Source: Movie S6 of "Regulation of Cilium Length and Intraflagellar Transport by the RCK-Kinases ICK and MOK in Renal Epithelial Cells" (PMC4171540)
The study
The authors work with mouse inner medullary collecting duct (IMCD-3) kidney epithelial cells. They test what two related kinases, ICK (intestinal cell kinase) and MOK, do in primary cilia, using knockdown, overexpression and live imaging of fluorescently tagged proteins, including components of intraflagellar transport (IFT), the microtubule-based transport system of cilia.

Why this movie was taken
It is part of the live imaging of the tagged kinases themselves. The cell belongs to a clonal line stably expressing GFP-ICK (GFP fused to the N-terminus of mouse ICK). The single grey-scale channel shows GFP-ICK fluorescence; there is no separate marker for the cilium, its base or its tip, and the paper does not say which end is which in this movie. Spinning-disc microscope, 100x objective, one panel. The printed clock runs from 0.000 to 41.040 (about 41 s in total, about 0.36 s per frame over 115 frames); playback is 20 frames per second. Scale bar 1 µm.

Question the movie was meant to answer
How does the GFP-ICK signal in the cilium behave over time; does it stay in place or change position, and if so, in which direction and how fast?

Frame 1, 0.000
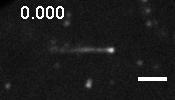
An IMCD-3 kidney epithelial cell carries a single primary cilium, a membrane-covered rod of microtubules growing from a basal body. The cilium cannot make its own protein, so IFT trains carry cargo along the axoneme: kinesin-2 motors walk toward the tip, where trains are remodelled, and dynein-2 brings them back. In other work, ICK and its relatives act on this system, limiting cilium length and regulating train turnaround at the tip, and ICK can phosphorylate the kinesin-2 subunit KIF3A. Here the kinase itself is tagged, to test whether it sits still, diffuses, or rides with the trains.

At the start, GFP-ICK is spread unevenly along about 2 µm of cilium. It is concentrated in a compact pool at one end, continues as a weaker, patchy shaft signal, and fades toward the other end. The pool is probably the distal tip, where ICK is known to accumulate, but with no base or tip marker a basal pool remains possible. The patches along the shaft could be kinase on IFT trains, or bound to the axoneme or membrane; one frame cannot separate these. Scattered puncta off the cilium are probably GFP-ICK on vesicles or in aggregates in the cell body, or autofluorescence.

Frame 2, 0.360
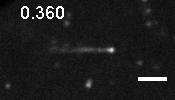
The GFP-ICK distribution does not visibly change over this 0.36 s. The pool at the end of the cilium stays compact and in place, and the brighter mid-shaft stretch stays where it was. Small differences in the faint shaft signal toward the opposite end are no larger than frame-to-frame noise.

This says little yet about transport. In other mammalian cilia, IFT trains move at a few tenths of a micrometre per second, so a train would advance only about 0.1-0.2 µm here, less than the width of a blurred spot. The pool is more informative: freely diffusing protein would probably even out along a 2 µm cilium within seconds, so binding or continual delivery probably maintains it. A steady pool can still exchange molecules with the shaft.

The puncta off the cilium also hold position, so neither cell nor stage drifted noticeably over this interval.

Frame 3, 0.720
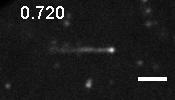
GFP-ICK still holds the same distribution: the terminal pool stays compact and in place, and the brighter mid-shaft stretch has not clearly shifted. The shaft signal next to the pool looks slightly more even, and the faint far end slightly more diffuse, but neither change exceeds the flicker between frames, so I would not call either one transport.

The elapsed 0.72 s begins to constrain the mid-shaft patch. A train moving at 0.3-0.5 µm/s, as reported in other mammalian cilia, would have covered roughly 0.2-0.35 µm since the start, about the width of a blurred spot. The patch as a whole has not visibly moved that far, so it is probably not one fast-moving train. It could be kinase bound to the axoneme or membrane, a paused or slow train, or several unresolved trains whose movements overlap. Dim moving trains could still be hidden in the shaft signal.

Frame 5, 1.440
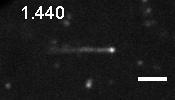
GFP-ICK keeps the same overall distribution through 1.44 s: the terminal pool has neither spread nor shifted, and the mid-shaft stretch is still separate from it. A shallow dip between the two looks a little clearer now, and the faint far end looks smoother, but both changes are within the flicker between frames.

The longer wait strengthens the case against the mid-shaft patch being one steadily moving train. At 0.3-0.5 µm/s it would have travelled about 0.4-0.7 µm since the start, enough to close much of the gap to the pool or clearly widen it. Bound kinase, a stalled train, or steady traffic of overlapping trains remain possible.

The fade toward the far end may not be purely a kinase gradient: if the cilium tilts out of the thin confocal section, that end would also look dim, and dim trains there would be hard to see.

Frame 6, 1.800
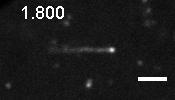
GFP-ICK may be gathering at a new place on the dim part of the shaft. A faint spot now stands out about 1.5 µm from the terminal pool, where the signal was more diffuse at 1.440, and the shaft between it and the mid-shaft stretch looks slightly more filled. The change is barely above flicker, so I treat it as a candidate rather than an event.

If it is real, the spot could be kinase on an IFT train that has moved in from the fainter end, or one that has come into the thin focal section. A single appearance gives no direction. A train at 0.3-0.5 µm/s should move only 0.1-0.2 µm by the next frame, so consistent displacement over several frames is needed to distinguish transport from a noise peak or bound kinase.

The terminal pool is unchanged, so any exchange with the shaft over this interval is either small or balanced.

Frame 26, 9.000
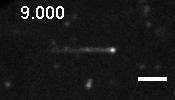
GFP-ICK in the shaft has shifted along the cilium while the terminal pool stayed put. A stretch of enriched signal passes from roughly 1.2 µm to 0.75 µm from the pool between about 3.2 and 5.8 s, then blends into the signal nearer the pool. That is about 0.15-0.2 µm/s toward the pool, slower than the roughly 0.5 µm/s typical of mammalian anterograde IFT (PMC7652414). It is probably kinase on one or more slow or pausing trains, though the broad stretch could contain several. A weaker shift goes the other way, from about 1.1 to 1.6 µm between 3.2 and 9.0 s at about 0.1 µm/s; I am less sure of it because it steps rather than glides. By 9.000 a fresh enrichment lies about 0.9 µm from the pool, so the similar-looking pattern hides turnover.

The candidate spot, about 1.6 µm from the pool, is nearly in its earlier place and holds there from about 7.6 to 9.0 s. That favours a binding site, a stalled particle or a vesicle beside the shaft over my earlier idea of an arriving train, although it could include kinase from the weaker outward shift.

Away from the cilium, some puncta have shifted by a tenth of a micrometre or more while others stayed put, so these are probably individually moving vesicles rather than stage drift.

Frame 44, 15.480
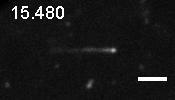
GFP-ICK has travelled along the shaft to the pool. The enrichment that lay about 0.9 µm away at 9.000 moves steadily nearer: its bright front is about 0.7 µm away at 11.2 s and 0.3 µm at 13.3 s, and by 15.480 it has merged into the pool's shoulder. The speed is about 0.13 µm/s, slowing to under 0.1 µm/s over the last 0.4 µm. Sustained one-way movement over most of a micrometre is hard to explain by diffusion or flicker, so this is probably kinase carried by a slow or crowded group of IFT trains. If the pool is the tip, the movement is anterograde, and it would deliver kinase to where trains are remodelled.

The arrival leaves the 0.2-0.4 µm of shaft beside the pool brighter relative to it. The pool's own peak has dimmed since 9.000, so no lasting gain there is visible; bleaching, or exit balancing delivery, would hide one.

The candidate spot about 1.6 µm from the pool faded after about 10 s, which weakens the idea of a lasting binding site there; the kinase may have unbound, moved on or bleached. The far end has dimmed too, but so have several puncta off the cilium, so bleaching or a small focus change probably explains part of the loss.

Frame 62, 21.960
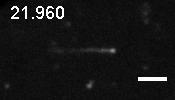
GFP-ICK keeps its graded distribution at 21.960, with a dimmer terminal pool ahead of a weaker shaft. The pool's position has held for nearly 22 s, so retention there probably outlasts any single train's transit. Since the start, the pool and two puncta off the cilium have all fallen to about two thirds of their signal, so bleaching alone could account for the pool's loss, and net exit of kinase is not needed.

The shaft just beside the pool behaves differently: the band about 0.2-0.4 µm away has hardly dimmed since 15.480, and from about 20 s it forms a small peak of its own. Kinase delivered earlier may be held or queued there, or fresh arrivals may be replacing bleached molecules. The peak does not travel, and no new run like the one that reached the pool by 15.480 can be followed.

The faint far end is slightly clearer than at 15.480. Bleaching cannot restore signal, so a focus change or newly arrived kinase probably contributes. A weak punctum about 0.25 µm to the side of that end has been visible on and off since the start and stays outside the shaft. It could be a vesicle near the ciliary base, which would fit the pool being the tip, but it could equally be unrelated cell-body signal.

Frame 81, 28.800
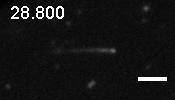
GFP-ICK forms a smoother gradient because the pool has dimmed further while the shaft beside it has not: the peak about 0.3 µm away now reaches roughly 70% of the pool's brightness, up from about half at 21.960. Its absolute signal has barely fallen, although puncta off the cilium and the rest of the shaft have lost about a seventh or more. Kinase is therefore probably being held, queued or replenished just short of the end. Weaker holding in the pool itself is not needed, because much of its dimming fits bleaching, with a small focus change or some exit possible.

The peak stays near 0.3 µm from the pool without travelling, so it is not one moving train. A weaker enrichment about 0.85 µm away is visible from about 23 to 26 s and then fades in place. Unlike the run that reached the pool by 15.480, neither advances, although a train at 0.3-0.5 µm/s would cross either gap within 3 s. Bound or stalled kinase fits best, with overlapping traffic possible.

The bright object off the cilium has dimmed and changed shape, so it is only a rough bleaching reference. The punctum beside the faint end remains outside the shaft, consistent with a docked vesicle or unrelated signal.

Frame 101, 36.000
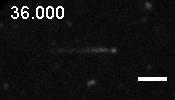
GFP-ICK is clearly split between a compact terminal pool and a shaft band, with a dip between them that has deepened since about 32 s to roughly half the band's brightness. The band's near edge has stayed about 0.25 µm from the pool, but its far edge reached out from about 0.45 µm to 0.85 µm by 34.6 s and has since begun to draw back.

While the band lengthened, the shaft 0.55-0.95 µm from the pool brightened by about a third, against the bleaching trend, and the part nearest the pool dimmed. Kinase may have spread from the pool side. But the shaft still farther out, 1.1-1.5 µm away, brightened first, at about 31-33 s, and faded as the band grew, which would also fit a slow arrival from the faint end at roughly 0.1 µm/s. No discrete spot joins the two, so I cannot choose between them.

The band's centre shifts only about 0.2 µm in 3 s, or roughly 0.05 µm/s, below typical IFT speed. That favours slow exchange with binding, stalled trains or overlapping traffic in opposite directions. The pool keeps its place throughout.

The faint end remains weak and diffuse. The punctum beside it is fainter and still outside the shaft.

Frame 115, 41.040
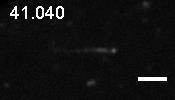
GFP-ICK in the shaft band has gathered back toward the terminal pool. From 36.0 to about 38.5 s the shaft 0.55-0.95 µm from the pool loses roughly a third of its signal while the part 0.2-0.45 µm away gains about a tenth. Bleaching or unbinding would dim both, so kinase probably moved toward the pool. The far edge retreats from about 0.65 to 0.47 µm from the pool by 37.8 s while the near edge stays put, roughly 0.1 µm/s if the edge marks real movement. After that the band changes little, and lengthens slightly to 0.25-0.6 µm by 41.040. The outward extension seen at 36.000 therefore was not lasting.

The gathered kinase does not visibly enter the pool. A dip between the two persists, deepest at about 37 s, when it falls to roughly a third of the band's brightness. Kinase may be stopping just short of the end, at a separate binding site or in a queue of trains.

The pool itself keeps its position, as it has for 41 s, so a retention site, probably the tip, coexists with a more changeable shaft population. One punctum off the cilium drifts about 0.1 µm while others hold, consistent with vesicle motion.

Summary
GFP-ICK in this cilium appears as two populations: a compact, long-lived pool at one end, probably the tip, and a changeable population along about 2 µm of shaft, part of which moves. ICK is known from other work to localise to ciliary tips and regulate IFT turnaround (PMC11412320), so retention there would place it where trains are remodelled, but no marker confirms which end this is.

Between about 2 and 16 s, two stretches of enriched signal travel along the shaft toward the pool, the second one reaching it. From about 15 to 29 s the pool and most of the shaft dim, as do puncta off the cilium, but the 0.2-0.45 µm beside the pool hardly dims. At 31-35 s the shaft band lengthens away from the pool, and by about 38 s it has gathered back, with a dip between it and the pool. Bleaching explains most of the overall loss, since the pool ends near 40% of its signal and the brightest off-cilium object near 45%, but not the changed distribution. Retention at the end, with delivery and exchange along the shaft, probably maintains the pattern.

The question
GFP-ICK does both. The pool stays in place from 0.000 to 41.040. Part of the shaft signal moves toward the pool: one enrichment at about 0.15-0.2 µm/s (about 2-7 s, from roughly 1.4 to 0.6 µm away) and a clearer one at about 0.13 µm/s (8.0 to 15.5 s, from about 1.1 µm to the pool). If the pool is the tip, this is anterograde. A weaker shift away from the pool, about 0.1 µm/s from 3.2 to 9.0 s, may be retrograde movement. These speeds are below the roughly 0.5 µm/s typical of mammalian anterograde IFT (PMC7652414), so slow, pausing or crowded trains are likely, but without a tagged IFT protein the carrier is unproven. After 16 s no comparably clear run is seen; a faint one could be missed. The band's later shifts, roughly 0.05-0.1 µm/s, are redistribution rather than the track of a particle.

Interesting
1. The pool is not perfectly fixed: its outer edge lies about 0.07 µm farther outward at 41.040 than at 0.000, mostly by about 14 s. Two puncta off the cilium shift as far the same way while others do not, so local drift or tilt is as likely as kinase settling at the extreme tip. Low confidence; track it against axoneme and membrane markers.

2. The shaft 0.2-0.45 µm from the pool keeps about 85% of its signal while the pool keeps 40%, and a dip separates the two from about 32 s. This suggests net accumulation just short of the end, perhaps queued trains or a separate binding site, though focus could contribute. Moderate confidence in two populations, low in their identity. Bleach the pool and shaft separately to compare recovery, and image tagged IFT alongside.

3. A punctum beside the faint end is visible at 0.000 and remains, dimmer, at 41.040. It could be a docked vesicle or centriole-associated kinase, marking that end as the base. Low confidence; label basal body, daughter centriole and Rab8 or Rab11 vesicles.

